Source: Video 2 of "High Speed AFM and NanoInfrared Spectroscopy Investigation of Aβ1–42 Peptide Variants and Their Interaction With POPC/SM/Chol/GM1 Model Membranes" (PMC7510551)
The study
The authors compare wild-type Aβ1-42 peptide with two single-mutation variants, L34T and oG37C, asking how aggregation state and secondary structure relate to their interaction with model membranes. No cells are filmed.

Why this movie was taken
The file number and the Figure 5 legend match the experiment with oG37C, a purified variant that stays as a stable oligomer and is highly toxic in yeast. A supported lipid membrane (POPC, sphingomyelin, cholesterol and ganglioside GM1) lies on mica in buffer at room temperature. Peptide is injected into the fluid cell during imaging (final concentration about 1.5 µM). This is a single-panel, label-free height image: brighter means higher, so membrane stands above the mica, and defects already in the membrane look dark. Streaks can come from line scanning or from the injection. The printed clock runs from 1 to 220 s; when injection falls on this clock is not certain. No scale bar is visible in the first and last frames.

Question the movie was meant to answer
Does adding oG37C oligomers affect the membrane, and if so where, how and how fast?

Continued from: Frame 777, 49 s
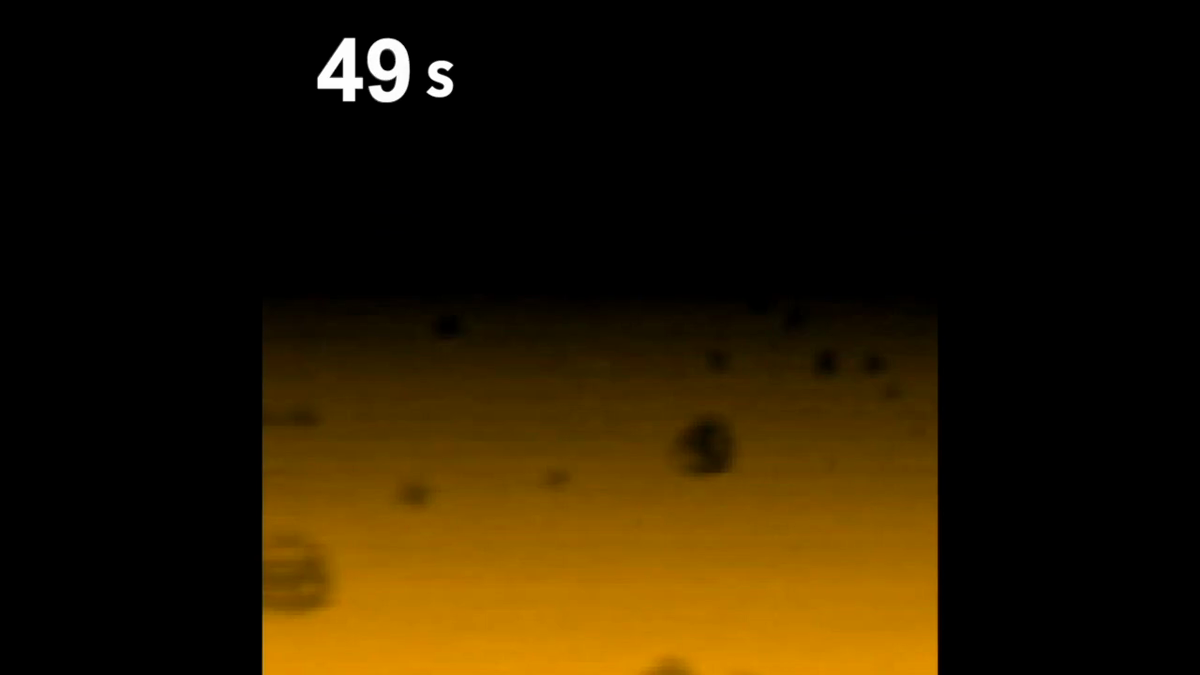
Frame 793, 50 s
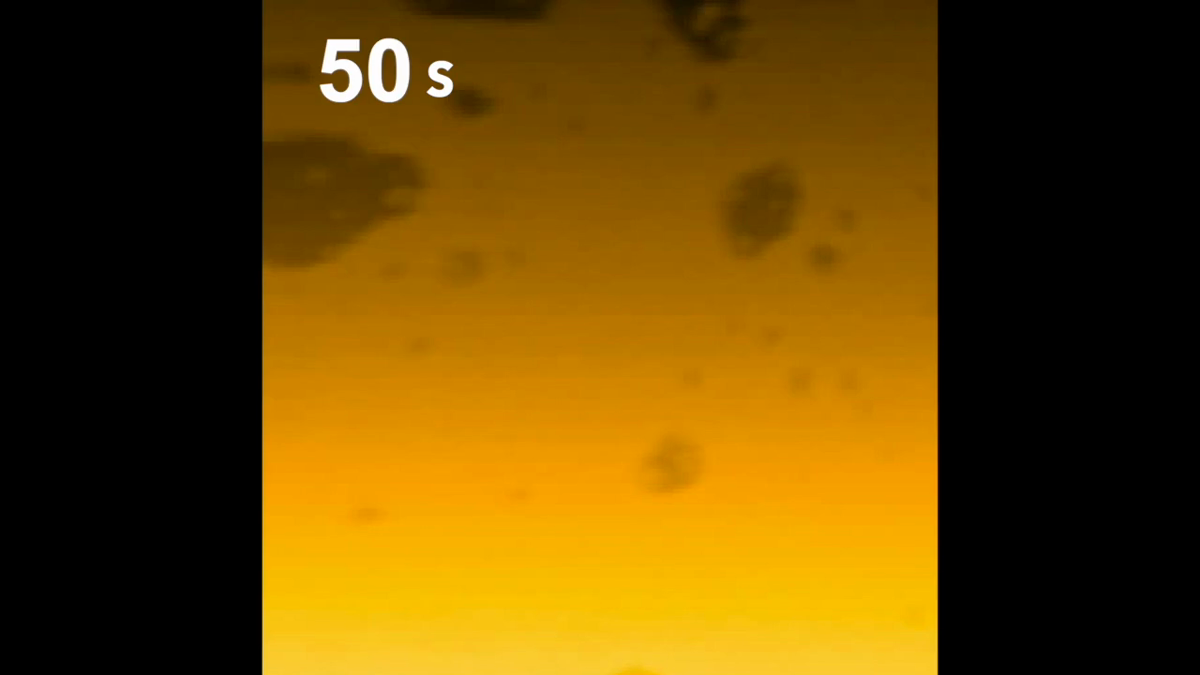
The bilayer is holding its existing holes over this second, with no measurable loss or resealing of lipid. The central hole, the row of small holes above it and the small holes beside it all recur in the same arrangement, shifted together by drift, and the central hole keeps about the same width. They look fainter because the height ramp compresses contrast, not because lipid is filling them in. The former mid-left hole has largely drifted out of view.

The half of the sheet hidden at 49 s is now readable and completes the match to the membrane before the disturbance: the gap with a tapering end is the old corner gap, and the large hole across from it is the old upper-corner hole. Their positions relative to the central hole are unchanged, so these are not new breaks by oG37C. Other openings at the sheet's upper edge lay outside the earlier view, so their age is unknown. The tapering, angular rim suggests that some edges stay pinned to the mica or stiffened by ordered lipid.

Small raised patches lie inside several holes, and the central hole is uneven in both scans, so poor tracking alone is less likely. They may be residual lipid or bound peptide aggregates; height cannot tell.

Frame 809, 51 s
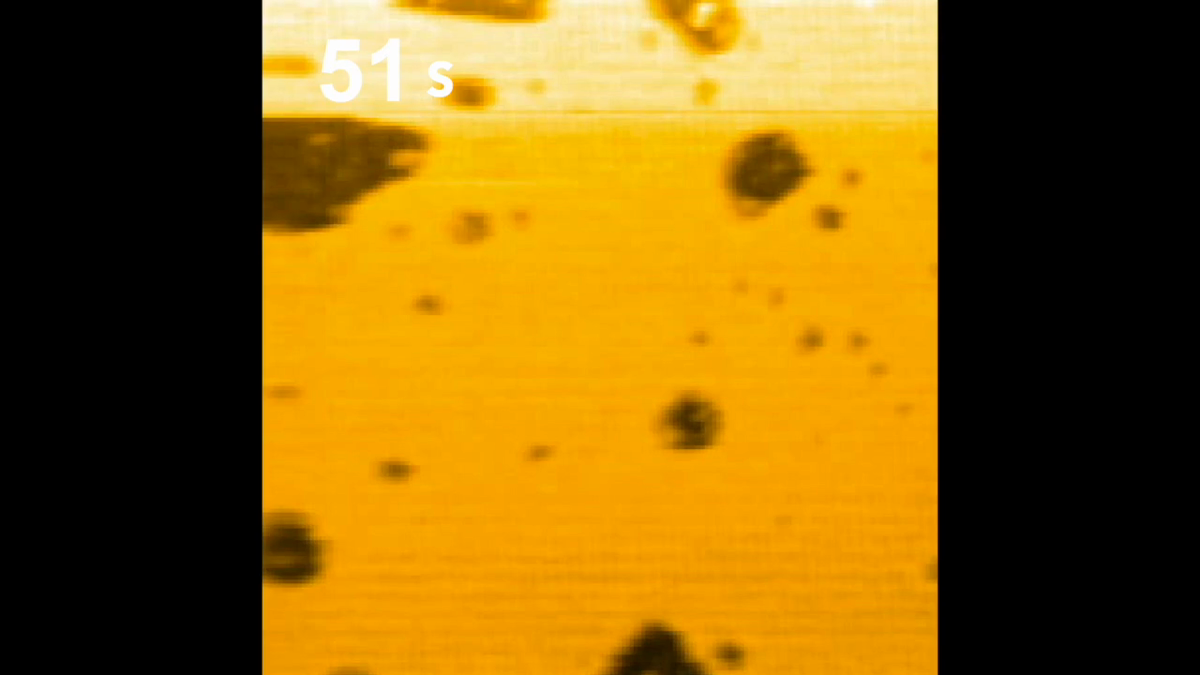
The bilayer is still intact between its defects, and a steadier height baseline now allows a comparison with the same membrane before the disturbance. The central hole, the tapering corner gap and the upper-corner hole have nearly their earlier outlines, and most small dips sit at sites that already carried one. What has gone is the loose material: the central hole is open over roughly twice its earlier area because its partly filled side is now deep, and the former mid-left hole has lost its shelf. The tall isolated particle has also gone, leaving a shallow dip with raised spots in it. Flow or the tip may have swept this material away; peptide action is possible but not needed.

A few dips read deeper than before, including one beside the triangle, whose apex is entering at the lower edge. Sharper tracking could explain part of this, so they are weak spots to watch rather than proven oG37C pores.

The straight height step near the start of the scan crosses membrane and holes alike, which fits tip recovery rather than a peptide layer; it also makes the gap's upper edge look cut flat.

This scan is a true before-and-after baseline: after the probable injection the sheet has kept its main rims.

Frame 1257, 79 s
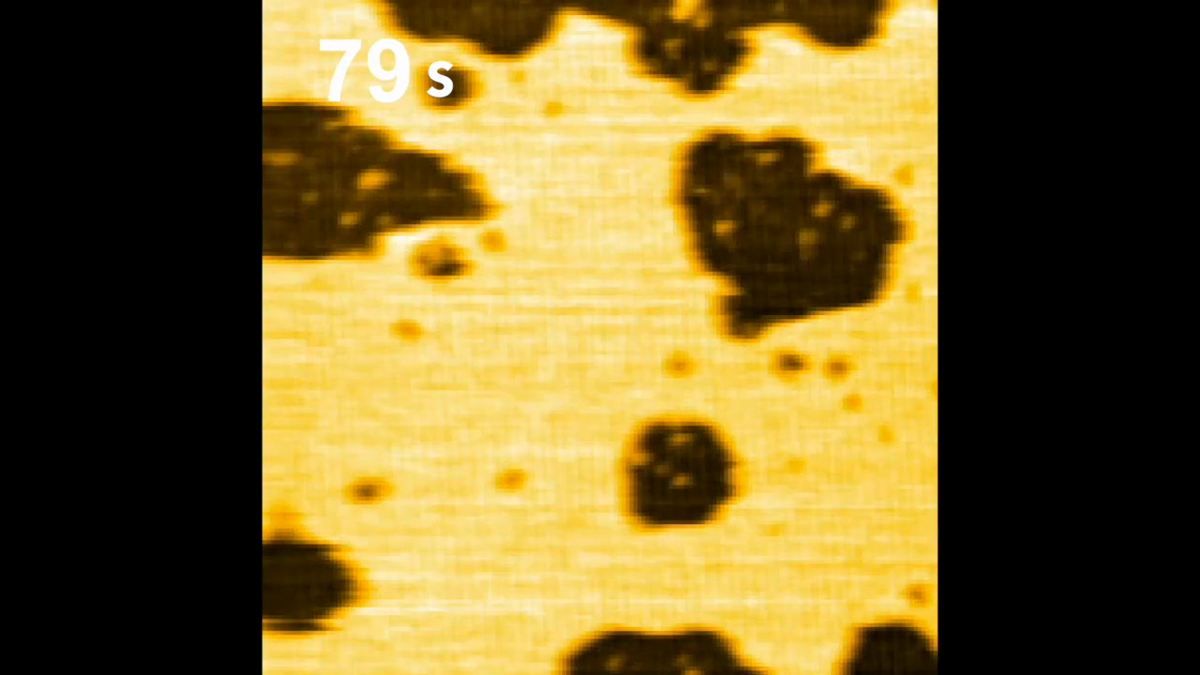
The bilayer is now losing area, at an accelerating pace: membrane covers about 93% of the visible field until 60 s, 83% at 75 s and 76% at 79 s. Existing openings widen while intact membrane stays largely unpierced. The central hole, nearly steady from 10 to 22 s, grows almost fourfold in area from 51 to 79 s. The former upper-corner hole gains only about a quarter until 64 s, then between 65 and 68 s takes in the two small holes beside it, and by 79 s a new lobe covers two faint dips below it. The triangle joins the dip at its side, and gaps at the upper edge merge by about 78 s, so any pinning of these rims is failing.

oG37C probably binds or inserts at exposed edges, lowering the cost of free rim or carrying lipid away, with weak spots giving advancing edges an easy path. In other work a different membrane-active peptide also erodes supported bilayers from their boundaries, like a detergent [PMC12735085]. Most isolated small dips hardly change, which argues against uniform pore formation. The tip was scanning this same patch before the disturbance without widening its rims, so scanning alone is an unlikely cause; delayed mechanical damage or tip-assisted peeling of loosened lipid remains possible. Raised spots stand on the newly exposed floor and may be lipid or peptide-lipid remnants, though the corner gap already held some raised material before. The overall brightening does not demonstrate a peptide coat.

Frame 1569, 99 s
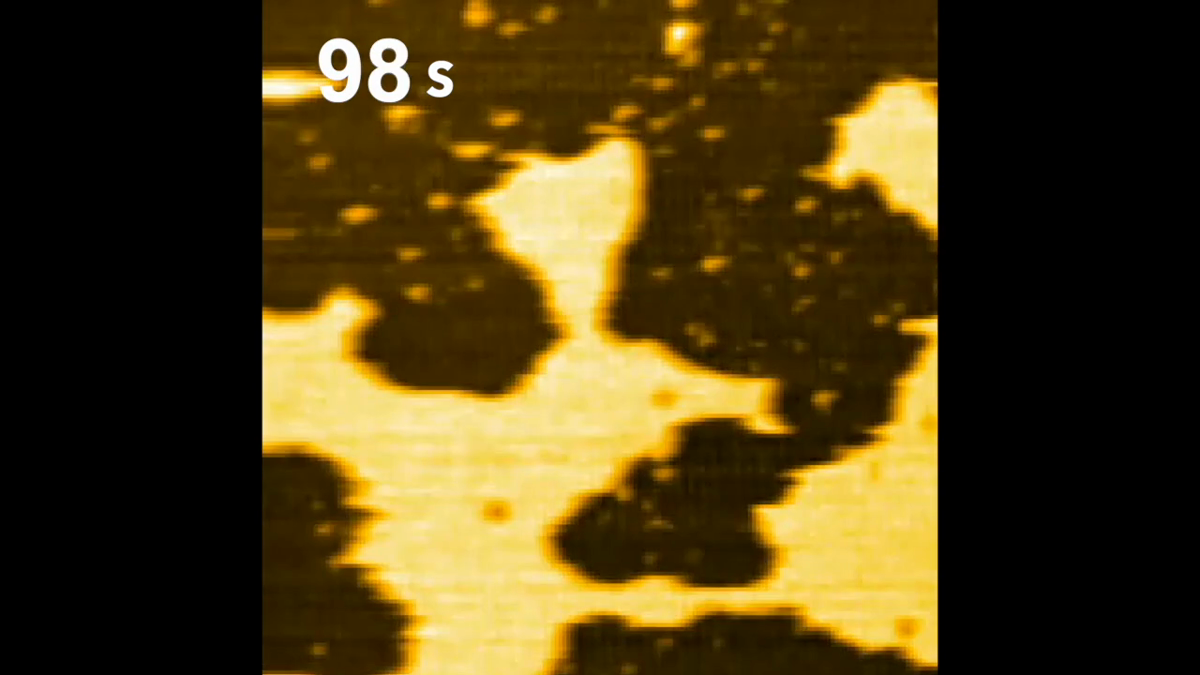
The bilayer is being dismantled from its edges, and separate openings are merging into one network. This is the fastest loss so far, about 2% of the visible field each second: coverage falls from 76% at 79 s through half at about 92 s to under 40% by 98 s. Rims advance in lobes. The tapering gap engulfs the small holes beneath it by 82 s and joins the upper gap by about 92 s. The large hole then breaks into that gap by 94 s, takes in two dips below it, and by 98 s meets the central hole, which had lengthened toward it. Other rim stretches barely move, and no new hole opens within intact membrane.

Loss speeds up as openings lobe and join, which fits attack along exposed rim, since more edge then lies open. oG37C probably stabilises these rims and helps carry lipid away, with dips as easy paths. Narrow necks and pointed remnants persist for seconds instead of rounding at once, so parts of the rim are probably pinned to mica or flow slowly. Scanning by the tip could also help peel edges.

The large hole's floor carries many raised spots, but the tapering gap's new lower lobe is nearly free of them, so removal of membrane does not always leave remnants.

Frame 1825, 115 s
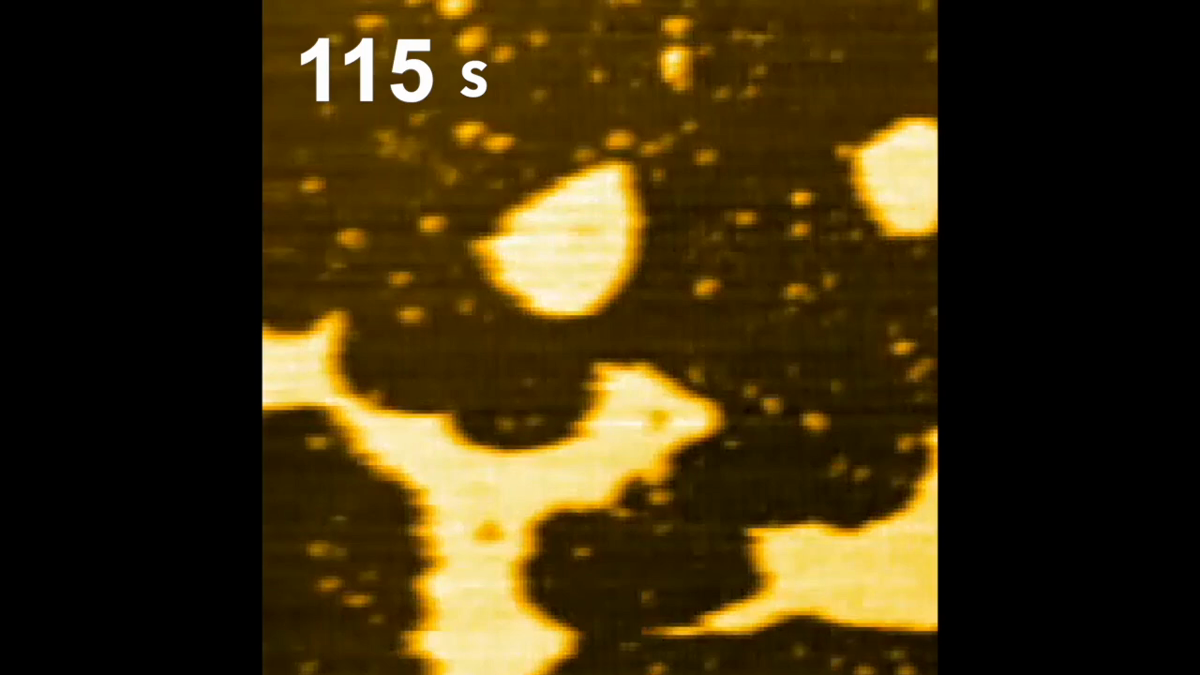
The bilayer is now breaking into separate pieces as its connecting strips fail, and only about a quarter of the visible field still carries membrane. Loss slows to under 1% of the field per second. The neck beneath the upper remnant severs right after 98 s, leaving an island. The bridge below the central hole thins gradually to a thread and parts between 114 and 115 s, leaving a pointed stub. Meanwhile the remaining column narrows mostly from its left side.

The isolated island barely shrinks after 101 s, but its concave side fills out into a teardrop. Lipid there still flows and its rim keeps some line tension, even while other rims are being lost.

The dip inside the column stays small even as rims close in, again favouring edge attack over pore growth. oG37C probably helps detach lipid at rims, but its supply, the local adhesion or the contact with the tip may vary, since the island resists for now. The column's ragged left edge has teeth along the scan direction, so the tip may help peel it. Many floor particles stay in place, suggesting attached residue, whether lipid or peptide.

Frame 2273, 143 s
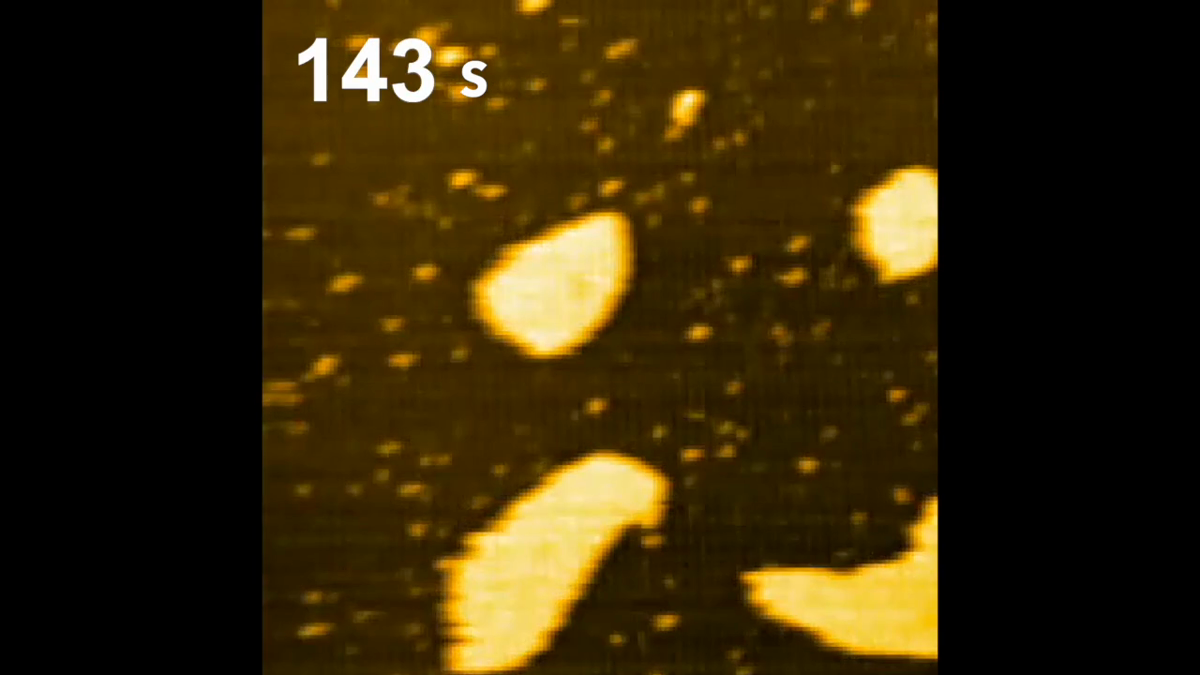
The bilayer keeps losing lipid at its rims, and the surviving pieces then rearrange into compact shapes. The stub has pulled back by 119 s, and by 120-122 s the column's foot is a closed end. Its left arm thins to a thread and parts at about 126 s; the remnant beyond the break is gone by 133 s, leaving particles on the floor.

Loss nearly stalls afterward: membrane covers about 16% of the field from 133 to 139 s and 15% at 143 s, while its shape changes markedly. The column's finger shortens and its concave side fills out between 141 and 143 s, making a smoother crescent. Membrane re-covers some bare floor, so lipid flows under line tension, and not every retreating rim means removal.

The dips end differently. The right arm's dip is opened by the rim and lost at about 124-126 s. The dip near the column's left rim is opened at 138 s by a deep notch that reaches it, but by the next scan, about a second later, the notch has filled in and no dip remains. The membrane healed there, which a fluid sheet with a tense edge can do.

The teardrop island shrinks only slightly, so loss remains uneven. oG37C may still extract lipid at rims, but it has not abolished their tension; the toothed left edge and the notch along the scan direction keep tip-assisted loss possible.

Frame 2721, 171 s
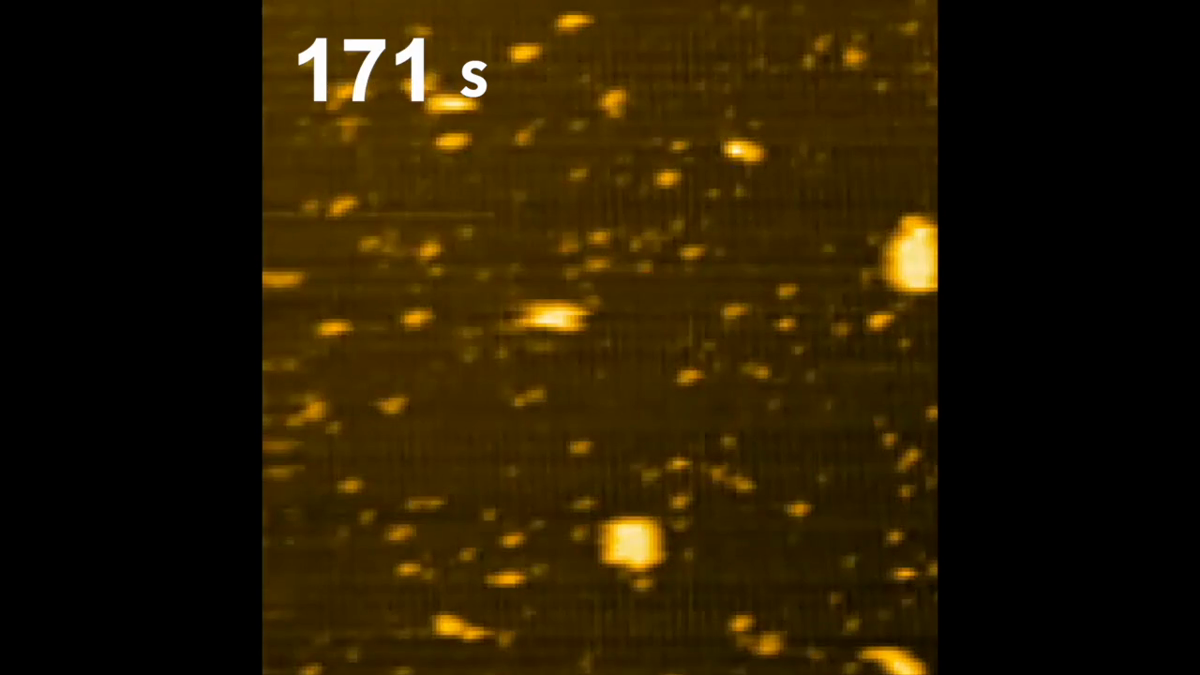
The bilayer's last islands are breaking up, leaving only about 2% of the visible field covered. Most area goes between 144 and 157 s, when coverage falls from about 15% to 5%: the crescent splits in two by 147 s, the lower sheet is cut back to a flat edge, and the teardrop collapses between about 149 and 154 s. Its endurance until then was temporary.

Loss then becomes intermittent. The upper crescent fragment draws in its tails, rounds by 161 s and shrinks little afterward, so its lipid is still fluid and under line tension. The teardrop's remnant pauses, then dwindles to a sliver, and the lower fragment nearly vanishes in a single scan between 166 and 167 s. Small size alone does not decide which piece goes next.

Flat cuts and tails along scan lines strengthen the case that the tip helps tear lipid, probably from rims oG37C has loosened. The crescent at 145 s is caught half cut, wide above one scan line and narrow below it. The crescent's tail leaves small particles where it broke, showing that some floor residue comes from dismantled membrane, with or without bound peptide.

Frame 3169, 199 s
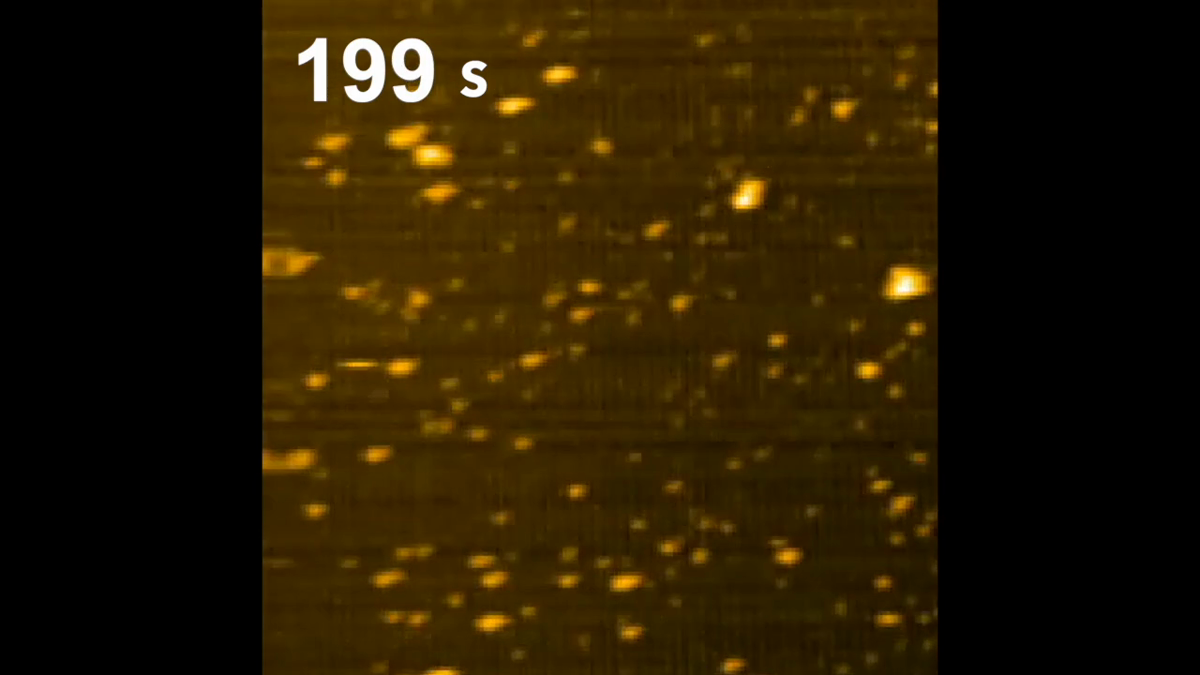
The bilayer is essentially gone within this field: its last islands shrink to remnants little bigger than the floor particles. Loss is quick at first. The rounded central island keeps its size until 171 s, is drawn out along the scan lines at 173 s, and is down to about half its width by 175 s and to a particle by 180 s; the sliver above it is already particle-sized by 173-175 s. The smear just before the collapse suggests the tip finished off that island. The island at the field's edge shrinks until about 185-189 s, then changes little. Rounding therefore gave no lasting protection. Smaller pieces have more rim per area, which probably exposes more of their lipid to oG37C, spontaneous detachment or the tip.

Both central pieces leave a particle at their site, so some floor residue is the last of an island, perhaps lipid with bound peptide. Most other particles keep their arrangement as drift carries them together, so they are held firmly to the mica. One exception spreads by 185 s into a low, uneven patch that persists; redeposited or tip-smeared material is possible. No bilayer regrows to cover the exposed floor.

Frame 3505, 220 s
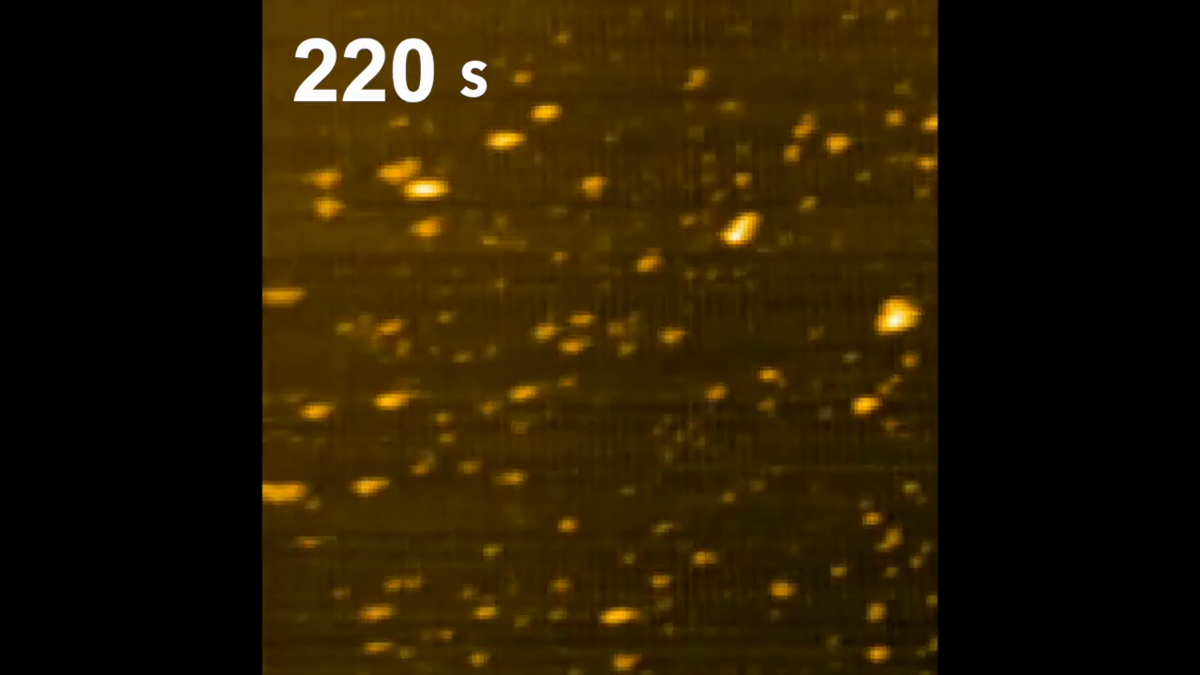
The membrane is at its endpoint: no continuous bilayer remains in this field, and none re-forms. Most residue keeps its arrangement as drift carries it together, so it is well attached to the mica. If oG37C is still in solution, it is not building an obvious layer on the exposed support.

Residue is still lost in small steps. A low, uneven patch at the field's edge, probably the one that spread earlier, narrows to a compact strip between about 209 and 211 s, so it was not lasting. One small particle is drawn into a scan-line streak at 202 s and is absent from 203 s onward, which suggests the tip dislodged it.

Overall, loss began at existing openings, advanced along rims, and was concentrated between about 65 and 100 s, when coverage fell from 90% to 35%; the remainder took another 70 s. The same patch had kept its main rims under the same tip from 1 to 26 s, so scanning alone is a poor explanation. That fits oG37C loosening exposed lipid, with the tip helping to tear it away. Without a printed injection time or a peptide-free injection on this patch, the movie cannot separate peptide, tip and delayed effects of the disturbance.

